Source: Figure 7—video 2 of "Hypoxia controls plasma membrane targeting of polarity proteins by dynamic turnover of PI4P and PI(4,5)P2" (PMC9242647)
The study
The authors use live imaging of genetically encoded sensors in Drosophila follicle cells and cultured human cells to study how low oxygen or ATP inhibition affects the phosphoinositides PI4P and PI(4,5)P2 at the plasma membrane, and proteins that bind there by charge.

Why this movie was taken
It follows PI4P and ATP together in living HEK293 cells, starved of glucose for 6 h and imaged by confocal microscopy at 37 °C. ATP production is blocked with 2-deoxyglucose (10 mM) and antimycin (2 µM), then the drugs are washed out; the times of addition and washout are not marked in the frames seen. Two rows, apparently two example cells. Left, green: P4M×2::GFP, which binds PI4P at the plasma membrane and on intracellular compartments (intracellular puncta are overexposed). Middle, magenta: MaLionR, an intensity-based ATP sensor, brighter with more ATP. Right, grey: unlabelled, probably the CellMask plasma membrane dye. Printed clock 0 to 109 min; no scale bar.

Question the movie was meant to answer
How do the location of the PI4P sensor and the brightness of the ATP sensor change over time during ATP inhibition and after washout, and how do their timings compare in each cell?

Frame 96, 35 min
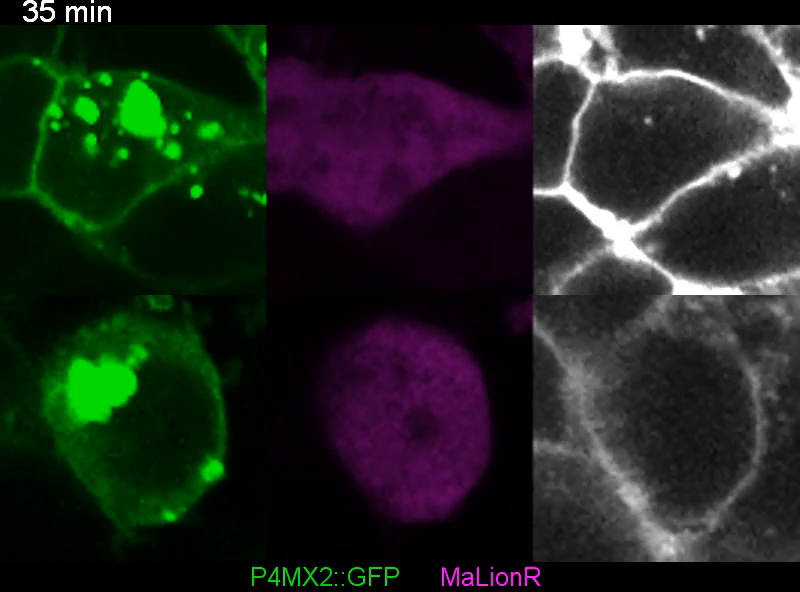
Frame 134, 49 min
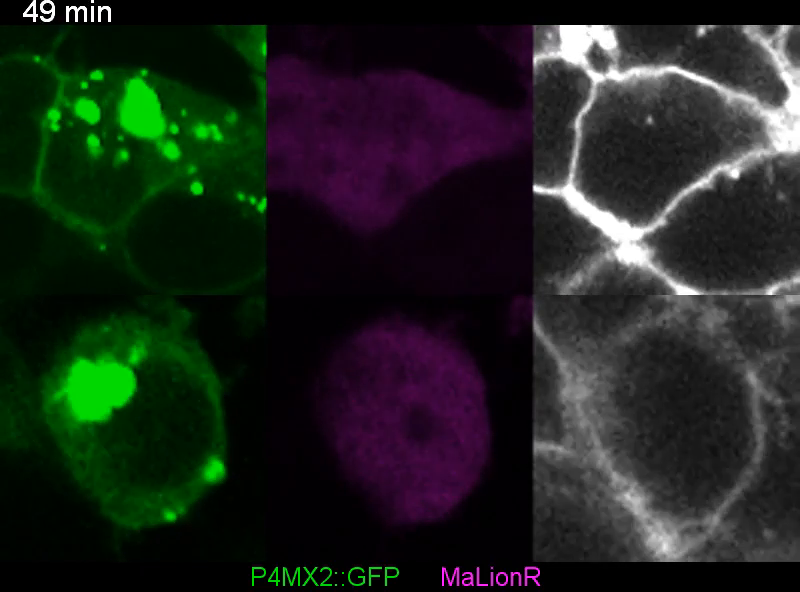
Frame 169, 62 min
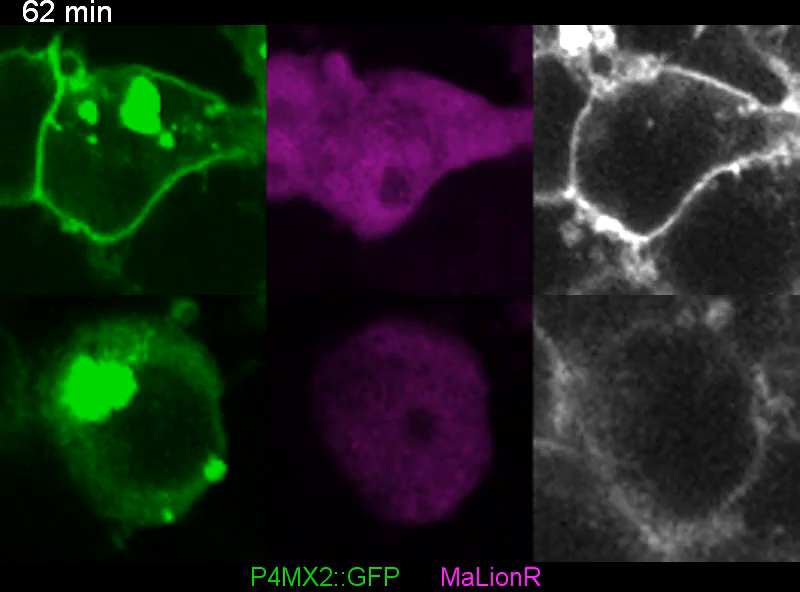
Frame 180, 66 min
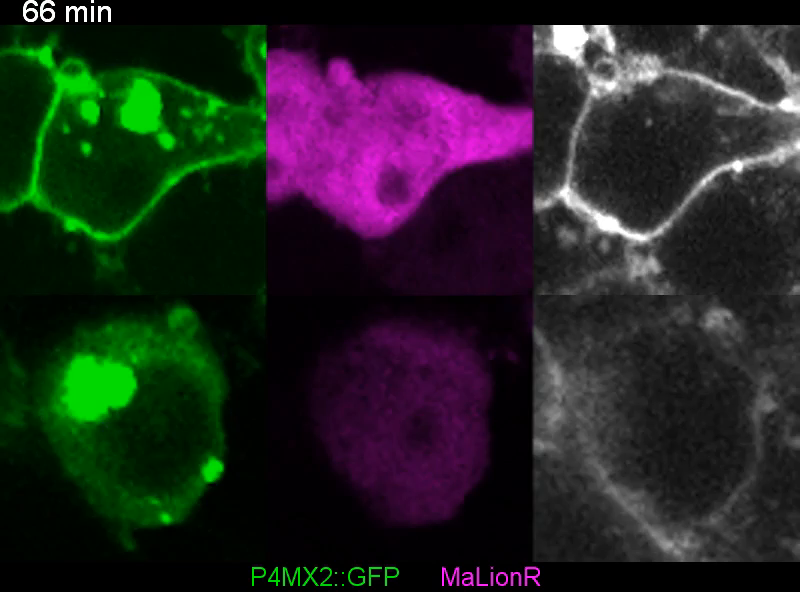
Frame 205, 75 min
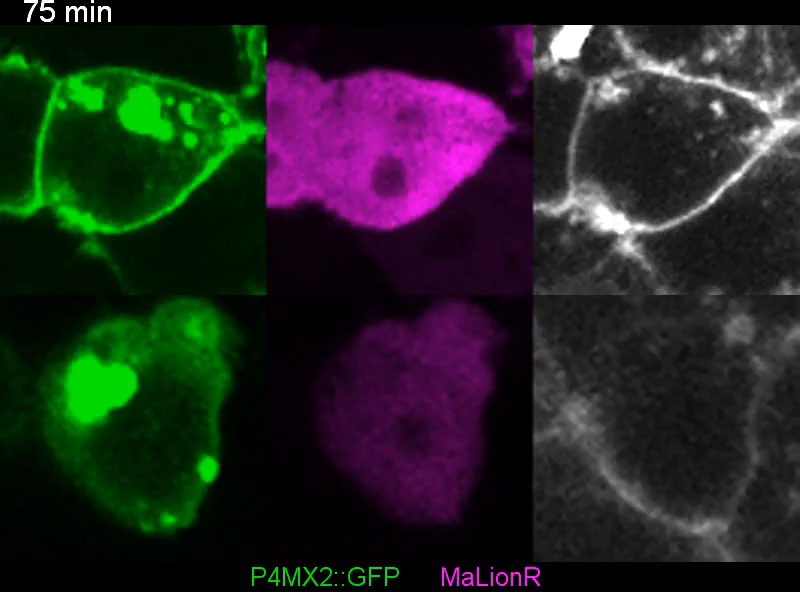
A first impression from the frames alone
Similar ATP-sensor brightness goes with different surface PI4P during inhibition and during recovery. At about 37-46 min the lower cell's MaLionR has crept up to a level that looks close to its level at about 87-96 min. Its P4M×2::GFP border is only partly restored, with cytosolic haze, in the first window, but matches its starting brightness in the second. A single ATP threshold for PI 4-kinase would predict similar steady PI4P at similar ATP. The difference suggests path dependence: inhibited-state ATP may be unavailable near the membrane, ADP/AMP may differ, the kinase complex may need reassembly, or lipid removal may be slower after washout. MaLionR compression at low ATP and sensor drift are the main alternatives. The comparison is by eye.

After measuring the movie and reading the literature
Loop of lipid versus ATP signal is unproven
In two of two cells in this movie the surface lipid PI4P is somewhat higher after drug washout than during the ATP block at the same raw ATP-sensor brightness, but the sensor falls by 16-29% at the medium change in four of four cells measured and the lipid was still changing, so a memory of energy history is not shown.

Cells make PI4P with ATP, so one might expect equal ATP to give equal surface PI4P. The first reader saw this fail in the lower cell and suggested that energy history matters. True ATP cannot be matched here: there is no calibration, pH control, ADP or local ATP signal. What follows concerns sensor brightness.

The named windows are not equally bright: MaLionR is 69 at 37-46 min and 85 at 87-96 min. At matched raw brightness, the border-to-cytosol index is higher in recovery in 2 of 2 cells and 5 of 5 border segments (lower cell right border 1.18 to 1.37; upper 2.60 to 2.77). The matched recovery lasts only about three real time points in one cell and one in the other, and the right-border-to-nucleus ratio goes the other way, 3.31 to 3.17. So the observation stands in part, as a modest difference.

It does not show memory. PI4P is falling in the first window and rising in the matched recovery frames, and a lipid that lags behind ATP must trace a loop. A lagged single curve fits most of the change (R2 0.88 and 0.80), although the fits are flexible and miss a bump at 25-38 min.

The ruler also shifts. MaLionR drops at the medium change in 4 of 4 cells in two inhibition movies, to 0.71-0.84 of its previous value, while median GFP and the third channel do not fall. The paper's means in Fig. 7A', B' and D show it too, and its never-inhibited controls also settle lower after exchange. One hypoxia cell shows no sharp drop at reoxygenation. Removing the step reverses the loop in 2 of 2 cells, right border 1.18 to 0.77. That reversal assumes the step is not ATP, which is untested. Buffer exchange is known to disturb MaLionG, but upward and briefly, so it is not a full match.

Against my reading: PI4P falls at a raw MaLionR of 69 yet rises at 58 at similar index. Lag alone cannot do that; it needs the sensor shift, or a true history effect. The drop is in nucleus and cytosol, as a true ATP fall would be. An early border measure also showed a small green fall in the lower cell.

The paper plots this pattern: its inset shows PI4P recovered with MaLionR still below the inhibition plateau, and its text says PI4P recovery precedes MaLionR. Supplement 2 shows that wortmannin delays recovery but has no ATP signal. The useful residue is a caution: raw MaLionR should not be compared across this washout.

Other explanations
1. Real path dependence (local ATP, ADP/AMP, kinase complex, PI supply, drug effects): about 12%. For: raw loop in 2 of 2 cells and opposite slopes in the n=15/19 mean of Fig. 7A'. Against: loop reverses if the step is removed; right/nucleus ratio shows none. No causal test available.
2. Washout drop is a true ATP fall: about 15%, overlapping rival 1. For: in nucleus and cytosol, sensor channel only, and absent in the hypoxia cell without exchange. Against: decline after exchange in never-inhibited controls.
3. ATP higher at 87-96 min: raw MaLionR is 23% higher, more if the step is removed. Part of the best explanation.
4. Shape change: lower-cell blebbing and edge flattening around 70-80 min can inflate the border; it does not explain the upper cell.
5. Bleaching or general focus loss: MaLionR rises during inhibition, and median GFP and third channel do not fall at the step. Rejected as main cause; an earlier border/cytosol measure did show a green fall of about 10-17% in the lower cell (73 to 61; 71 to 64), so small movement is not excluded.

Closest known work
PMC9242647 (source, opened): same experiment, both signals against time, PI4P recovery before MaLionR. Left as new: comparison at matched MaLionR and the measured washout step, neither of which establishes new lipid biology.
PMC11126915 (iATPSnFR2, opened): buffer exchange transiently raises MaLionG and other cp/split-GFP sensors, not eGFP; MaLion responds less at 37 C. Differs in colour variant, direction and duration.
PMC7186936 (ATeam calibration, opening only): in-cell calibration needed.
Other searches found no closer match; the original MaLion paper was not retrieved.

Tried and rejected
Equal brightness of the named windows (69 vs 85). Full index recovery (1.87 vs 2.57). Steady-state reading (opposite slopes). MaLionR saturation in matched windows (none). Repeated frames (each real time point fills 2-3 frames; counts above are not independent). Green bleed or general focus loss as the cause of the step (median GFP and third channel do not fall). Static single curve (0.77/0.61). Lag fits as proof of no memory (too flexible). Automatic largest-drop frames (129, 138) are window starts, about frame 130-134 in this movie. Medium background: a faintly labelled region shows no clear step (11 to 11, integer-limited). CellMask carry-over not tested directly.

